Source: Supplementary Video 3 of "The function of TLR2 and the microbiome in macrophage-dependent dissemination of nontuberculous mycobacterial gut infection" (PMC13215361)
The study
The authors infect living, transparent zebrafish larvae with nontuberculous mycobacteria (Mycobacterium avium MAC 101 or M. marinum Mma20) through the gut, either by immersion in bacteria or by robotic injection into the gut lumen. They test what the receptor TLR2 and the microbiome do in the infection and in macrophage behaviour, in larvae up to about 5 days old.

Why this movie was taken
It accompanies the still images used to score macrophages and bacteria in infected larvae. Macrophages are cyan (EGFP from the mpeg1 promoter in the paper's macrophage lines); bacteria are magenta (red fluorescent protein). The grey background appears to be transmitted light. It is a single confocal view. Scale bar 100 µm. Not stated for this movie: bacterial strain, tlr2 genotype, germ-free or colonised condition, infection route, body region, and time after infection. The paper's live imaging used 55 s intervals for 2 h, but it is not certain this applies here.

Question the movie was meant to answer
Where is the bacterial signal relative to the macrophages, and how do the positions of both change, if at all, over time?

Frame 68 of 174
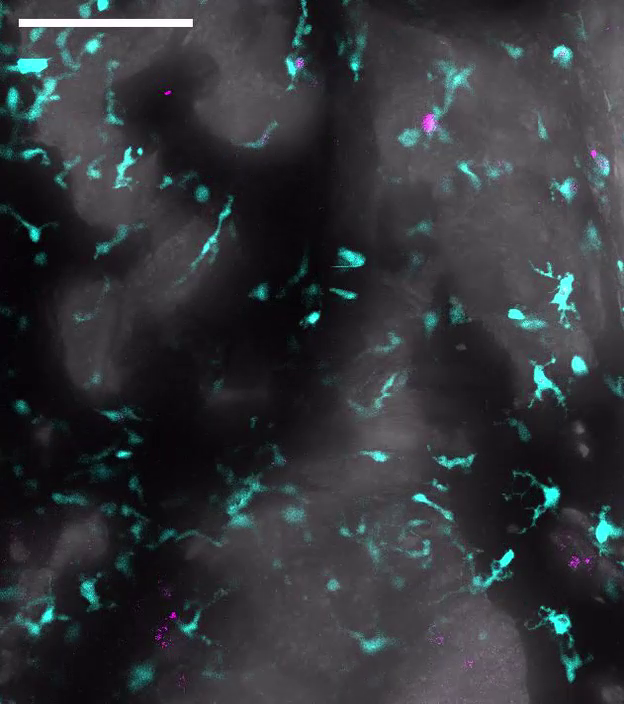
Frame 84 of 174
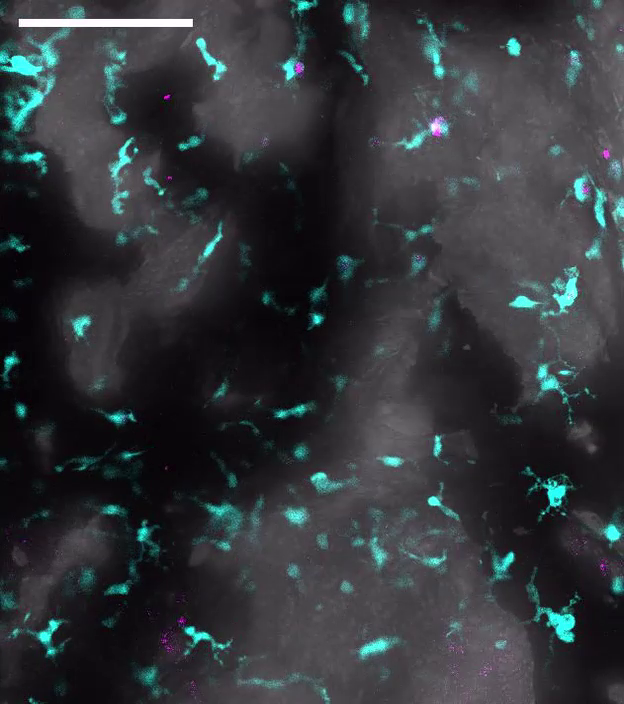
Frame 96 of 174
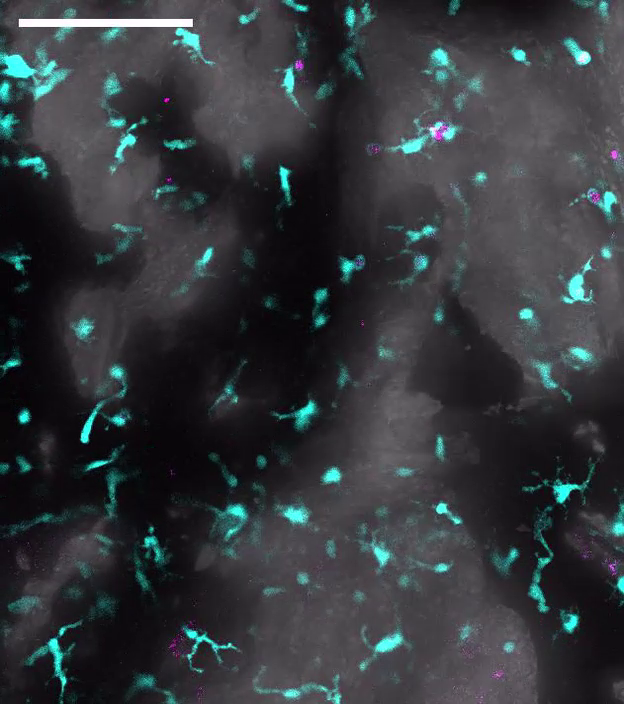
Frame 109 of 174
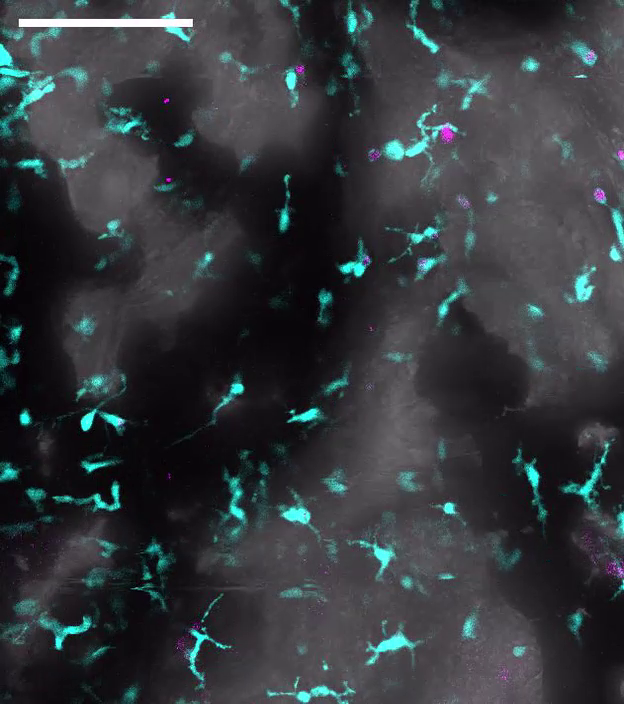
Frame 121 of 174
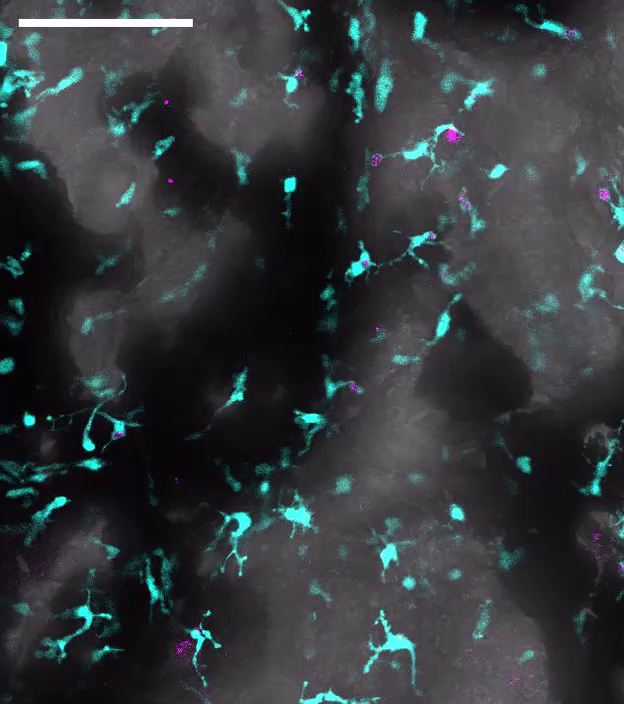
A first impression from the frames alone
Near-complete macrophage cover of a bacterial mass reverses and leaves the mass intact. Seen: macrophage signal covers most of the mass at about frames 76-102. It then draws back to a cap (109-129), and the mass is exposed at 135 and again at 174 after another contact. The mass is not visibly fragmented or cleared. Inference: this could be abandoned or frustrated phagocytosis of an oversized target, inspection of an unlabelled or reporter-dim infected cell, or overlap in depth. The repeated engage-and-release cycle is more informative than simple non-contact.

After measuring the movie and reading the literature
Macrophages overlap a bacterial mass, then leave it
In one living zebrafish larva, signal from immune cells almost covers one cell-sized bacterial mass for about 27 frames and then draws back, leaving the mass in one piece with little or no loss; without depth information the movie cannot show whether the cells tried to swallow it or passed above or below it.

First, what cannot be tested: the movie has no depth information and no membrane or actin label, no other movie of the paper can repeat it, and the count is one event on one mass.

Seen: an oval clump of bacterial signal, about 11 by 8 µm, stays in the upper tissue. Macrophage signal is absent from it at frames 31-36, partly overlaps it at 40-70, covers 80-100% at 76-91, falls to about half by 102, becomes a curved cap on one edge at 104-129, and is gone at 133-150. A weak contact follows at 151-168 and the clump ends bare. It stays in one piece. Mean red signal was 20.4k before, 21.5k during, 18.8k after and 18.7k at the end, with noise of 1.5-2.1k; a small loss is not excluded. Signal approaches from four directions, judged by eye without tracking. The left cell already carried a dim bacterial spot before full cover.

Against a simple engage-and-release reading: among 423 overlapping control positions in the same tissue, 6.4% were covered for as long, so prolonged cover is not exceptional here. The composite makes a dark hole in green at the clump even when no cell is near, so the hole seen in the wrapping stage is weak evidence. Macrophage contrast dips at 61-80 and motion streaks accompany the sudden rise at 76, so focus shifted then. The clump moves about 20 px more than my estimate of tissue drift, mostly after the cover, so it is not proven fixed.

What still favours contact is shape: processes end on the clump, and a cap follows its edge, breaks and re-forms. I give partial wrapping and withdrawal about 45%, overlap in depth about 35%. The oversized-target idea is unlikely, because the clump is no larger than a macrophage. Whether it is a free aggregate or bacteria in an unlabelled or dead cell is untested.

The paper uses this movie only to support co-localisation. The figures opened (6, 7, 10-12, Supplementary 2 and 5) do not show the event. The nearest paper opened shows successive uptake of mycobacterial clumps in culture; withdrawal without uptake in a living larva would be the new part. It remains a single, plausible case of a known kind.

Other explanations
1) Overlap in depth, especially at 76-86 where cyan and red superimpose (about 35%). For: 10x NA 0.75 objective stated for the paper's live imaging (not certain for this movie), orthogonal views stretched in z, chance cover not rare. Against: edge-following cap. 2) Frustrated or failed uptake because the target is oversized (about 10%). Against: 11 x 8 µm is not larger than a macrophage; no cup label exists to test it. 3) Display or focus artefact as the whole cause (about 5%). For: focus shift and streaks near the onset. Against: red area and edge sharpness are stable while the macrophage visibly changes shape. Remaining about 5%: other, including loss of a small portion below detection. Separate question, not exclusive of these: the mass could be bacteria in an unlabelled, dying or reporter-dim cell, or a free aggregate, or autofluorescent debris. Size fits a cell, no outline is visible, and no test here decides it.

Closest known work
Nearest opened: PMC5319838 (passages read): human macrophages in culture take up M. tuberculosis aggregates and dead infected cells one after another and often die. Same: successive macrophages at one clump. Different: uptake rather than withdrawal, other host and species. PMC4819607 (passages read): zebrafish macrophages engulf dying M. marinum-infected macrophages; failure in the mutant is of migration, not of completion. PMC13117700 (passages read): macrophage membrane extends along opsonised microneedles and then retracts; same extend-retract behaviour, no infection. PMC7289964 (passages read): zebrafish phagocyte review, listing Bernut 2014 on M. abscessus cording preventing phagocytosis (PMC3956181, not opened). PMC5524727 and PMC4509513: abstracts only. What would be left as new: possible cover and withdrawal without uptake at a compact nontuberculous mass in a living larva, seen once. The search was limited, so absence from print is not shown.

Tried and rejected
Prolonged cover as proof of attraction to the mass: not supported, 6.4% of 423 non-independent controls match it. The green hole as proof of wrapping: weakened, since the hole is present with no cell near. Mass fixed in tissue: not proven, about 20 px excess movement. Fragment carried off: none seen; the left cell's tail spot predates full cover, and no distinct red spot is seen in the right cell at 160-174, but a small loss (8-13% at most) is not excluded. Magenta streaks at 33, 111 and 132: line-shift artefacts. Lower-left cluster as a replicate: signal too variable. Number of different macrophages: not tracked, only four directions of approach by eye.

